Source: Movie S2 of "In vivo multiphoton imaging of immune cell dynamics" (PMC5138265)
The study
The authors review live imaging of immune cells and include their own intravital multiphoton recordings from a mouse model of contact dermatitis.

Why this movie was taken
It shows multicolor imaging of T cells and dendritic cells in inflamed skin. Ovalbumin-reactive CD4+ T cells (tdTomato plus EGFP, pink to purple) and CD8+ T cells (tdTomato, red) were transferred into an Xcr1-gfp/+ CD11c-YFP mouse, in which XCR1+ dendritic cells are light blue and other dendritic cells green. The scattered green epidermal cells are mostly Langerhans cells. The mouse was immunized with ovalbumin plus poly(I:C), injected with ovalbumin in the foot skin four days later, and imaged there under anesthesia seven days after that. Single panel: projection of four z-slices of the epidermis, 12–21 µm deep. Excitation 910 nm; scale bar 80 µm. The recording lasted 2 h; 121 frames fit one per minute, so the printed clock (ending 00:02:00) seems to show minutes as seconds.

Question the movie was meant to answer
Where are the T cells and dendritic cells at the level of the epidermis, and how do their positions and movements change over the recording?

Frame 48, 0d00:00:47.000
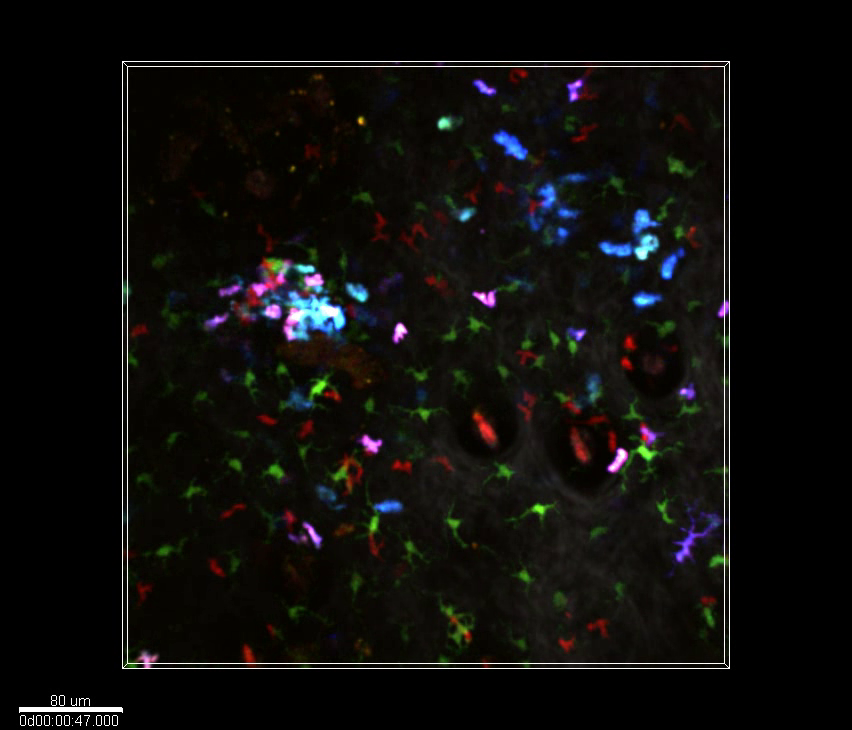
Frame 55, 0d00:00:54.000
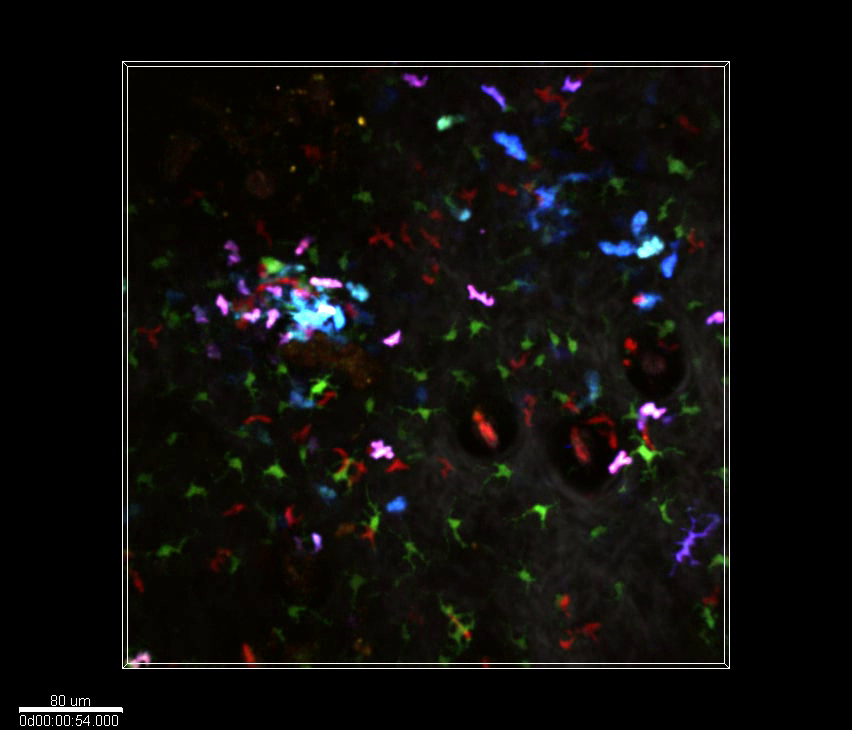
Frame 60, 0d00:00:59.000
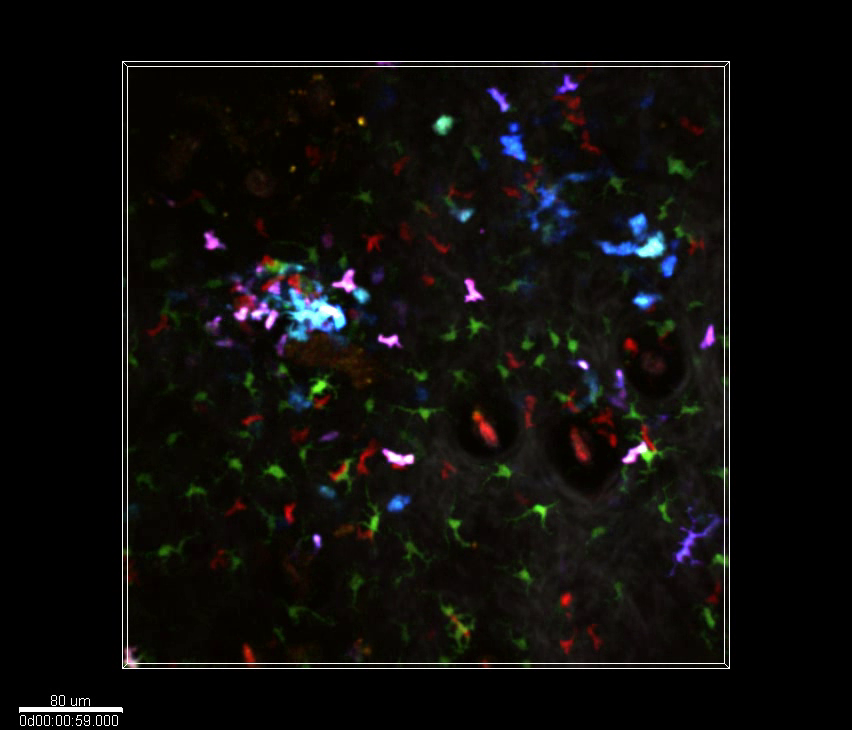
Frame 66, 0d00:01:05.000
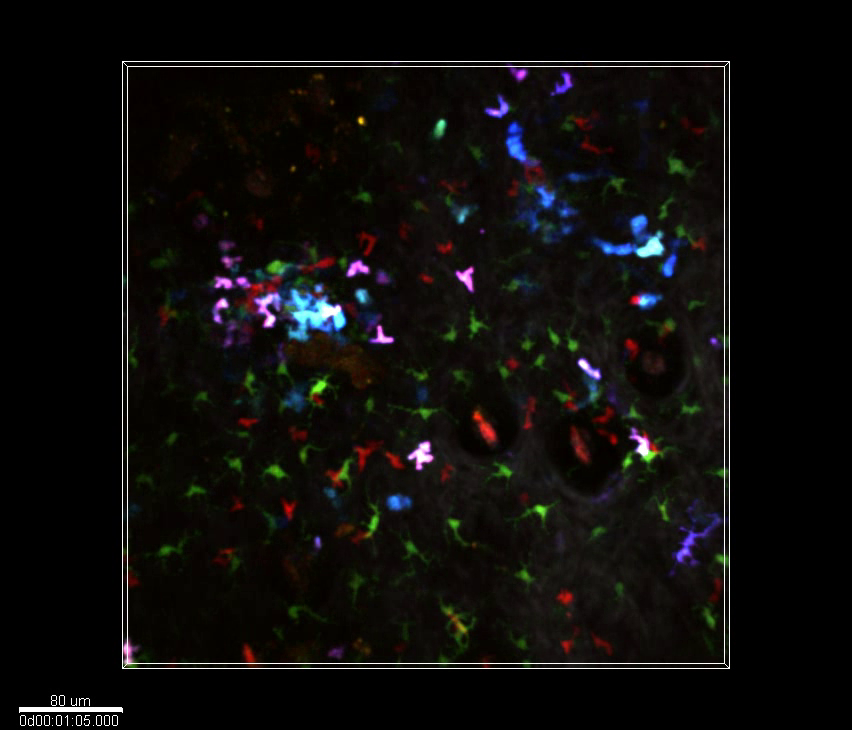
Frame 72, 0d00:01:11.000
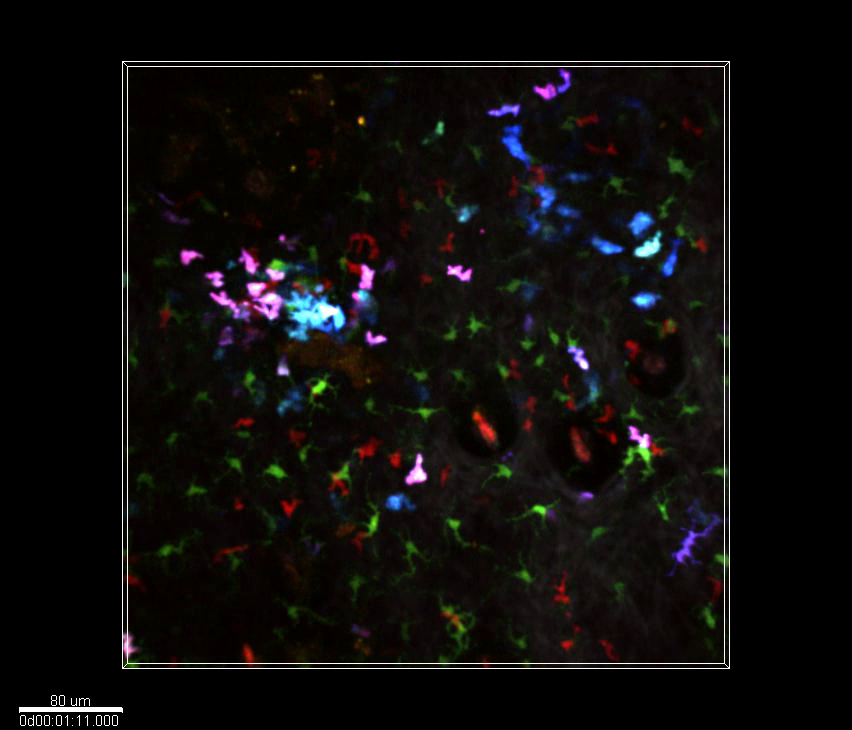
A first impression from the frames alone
A slow CD4+ T cell appears to approach the dendritic core over about an hour and then remain there. A bright CD4+ cell begins isolated on the follicle-facing side of the cluster and mostly reshapes for about 45 min. It then steps repeatedly toward the cluster and reaches the core edge around 97-107 min. The bright CD4+ cell held against the core at the end lies where this path finishes and is probably the same cell. The net displacement is roughly 45 µm, about 1 µm/min once under way, much slower than the short scanning runs. A second isolated CD4+ cell farther out also shifts about 50 µm, partly toward the cluster, and then stalls. Slow, persistent approach followed by a stop would differ from rapid scanning and is a candidate for directed recruitment.

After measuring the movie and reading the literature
One skin T cell creeps to a cluster
In inflamed mouse skin, one helper T cell stayed near its starting point for 45 minutes, then crept about 50 micrometres to a cluster of dendritic cells and kept crawling along its edge, but only 13 of 27 tracked helper T-cell paths in that layer led toward the cluster.

The cause of this movement cannot be tested here: there is no signalling reporter, blockade or second animal, and contact is seen only in projection. The one test that can be run, inward bias over the CD4+ population, came out against directed recruitment, with limited power.

The path itself is real. The bright CD4+ cell on the follicle-facing side of the XCR1+ cluster is one object from frame 1 to the end: the backward path is the same at four thresholds, and the one crowded moment is clear in the zoom. It wandered for 45 minutes (41 µm of path, 5 µm net), then moved 50 µm, 48 µm of it inward, at 0.82 µm/min, and touched the core from about frame 99. Local drift is at most about 1.6 µm.

Neither of the two cells stopped. The focal cell crawled another 12 µm along an edge XCR1+ cell by the end. The second came 47 µm closer, then moved 26 µm sideways.

Its pace hardly changed (median steps 0.85, 1.02, 0.96 µm/min); it stopped turning back. Shuffling its own movements suggests this switch is not simple disorder (p=0.011 to 0.067), though the test followed the observation. Guidance could do that, and so could intermittent persistence.

Across the field, 13 of 27 CD4+ tracks went inward, with mean cosine -0.04 (p=0.80), whichever of four centres was used. One CD4+ cell made a longer persistent run mostly away. The same kind of test finds the inward movement of dermal XCR1+ cells (0.59, p<0.001), matching the dendritic-cell paths the authors draw.

Several measurements lean the other way. Of 5 tracks lasting at least 60 frames, 4 went inward (p=0.15), including both chosen cells; dermal CD4+ cells near the cluster show borderline bias (p=0.05); power is about 60% for a mean cosine of 0.3; and cells that merge with the cluster are lost. A weak bias or a special slow group is not excluded.

The source paper says T cells swarm around these clusters and enter the epidermis at the apex. Its Fig. 1d shows this cell unmarked, and it draws tracks only for dendritic cells. Slow, branched T cells in epidermis are known. What remains new is one sideways approach within the epidermis to the apex. I judge it a clean single-cell path of an ordinary kind, with a chance encounter at about 62% and directed recruitment at about 25%.

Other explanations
1. Directed recruitment of this cell, or of a slow epidermal subset, toward the cluster. About 25%. For: straightness 0.13 to 0.60, 48 of 50 µm inward, contact follows; block tests; 4 of 5 long tracks inward; borderline dermal CD4+ bias. Against: 13 of 27 overall; slow tracks (<0.8 µm/min, n=10) 6 inward, mean cosine 0.14, p=0.53; the second cell turned sideways. Low power throughout.

2. Following a physical route, such as the rim of the brown autofluorescent patch or the slope of the protruding cluster. About 11%. For: the cell skirts the patch. Against: nothing tests it; four slices are projected.

3. Drift, focus change or identity swap. About 2%. Against: drift at most about 1.6 µm, same path at four thresholds, crossing resolved. Contact could still be overlap in projection.

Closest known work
Nearest opened: PMC5138265 (source): T cells swarm around the clusters and enter epidermis at the apex. Left as new: one tracked CD4+ cell already in the epidermis approaching that apex sideways at near-constant speed and continuing to crawl on it. The paper's reference 52, cited for T cells swarming around clustered dermal dendritic cells, was not opened.

PMC4099935 (passages opened): CD4+ and CD8+ T cells are branched in epidermis, and slow as inflammation resolves. Same: shape, slow motion. Differs: no approach to a dendritic cluster in the passages read.

PMC5705559 (passages opened): OT-II CD4+ cells in LPS-inflamed ear; below 2 µm/min is called arrested; no directional bias, no stable contacts with infiltrating dendritic cells. Same: no bias. Differs: tissue, stimulus, faster cells. By that 2 µm/min rule the focal cell would count as arrested throughout.

PMC6440485 (passages opened): long MHC class II-dependent OT-II/dendritic-cell contacts in ovalbumin DTH ear skin. Same: prolonged contact. Differs: inside lymphatic capillaries.

PMC8515907, PMC12336041 (search openings only): leukocyte clusters, and CD4+ T cells beside macrophages, in contact hypersensitivity.

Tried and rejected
- Identity swap at frames 80-88 or near the core: rejected.
- Drift: rejected.
- CD4+ inward bias by distance, speed and track length: none significant. By minimum length 30, 40 and 60 frames: 7 of 11, 4 of 8 and 4 of 5 inward, p=0.58, 0.95, 0.15. The nearest to significance was outward, in fast tracks (n=17, displacement-weighted p=0.06).
- Positive control: the same kind of test finds the dermal dendritic-cell convergence that the paper draws.
- Epidermal CD8+ bias: none (n=15 and 21, p=0.98 and 0.21).
- Focal cell also extending into the deeper movie: inconclusive (61 under its mask against 51 for shifted masks).
- Whole-track direction randomisation: focal cell p=0.004 with 5-min and 0.08 with 10-min blocks; second cell 0.014 and 0.10; single-step values are smaller but ignore ordinary persistence.
- Testing for a change after seeing it at frame 45 inflates the block-test significance; treated as suggestive only.
- Focal centroid is disturbed at frames 81-83 by the passing cell and was interpolated there in a check.

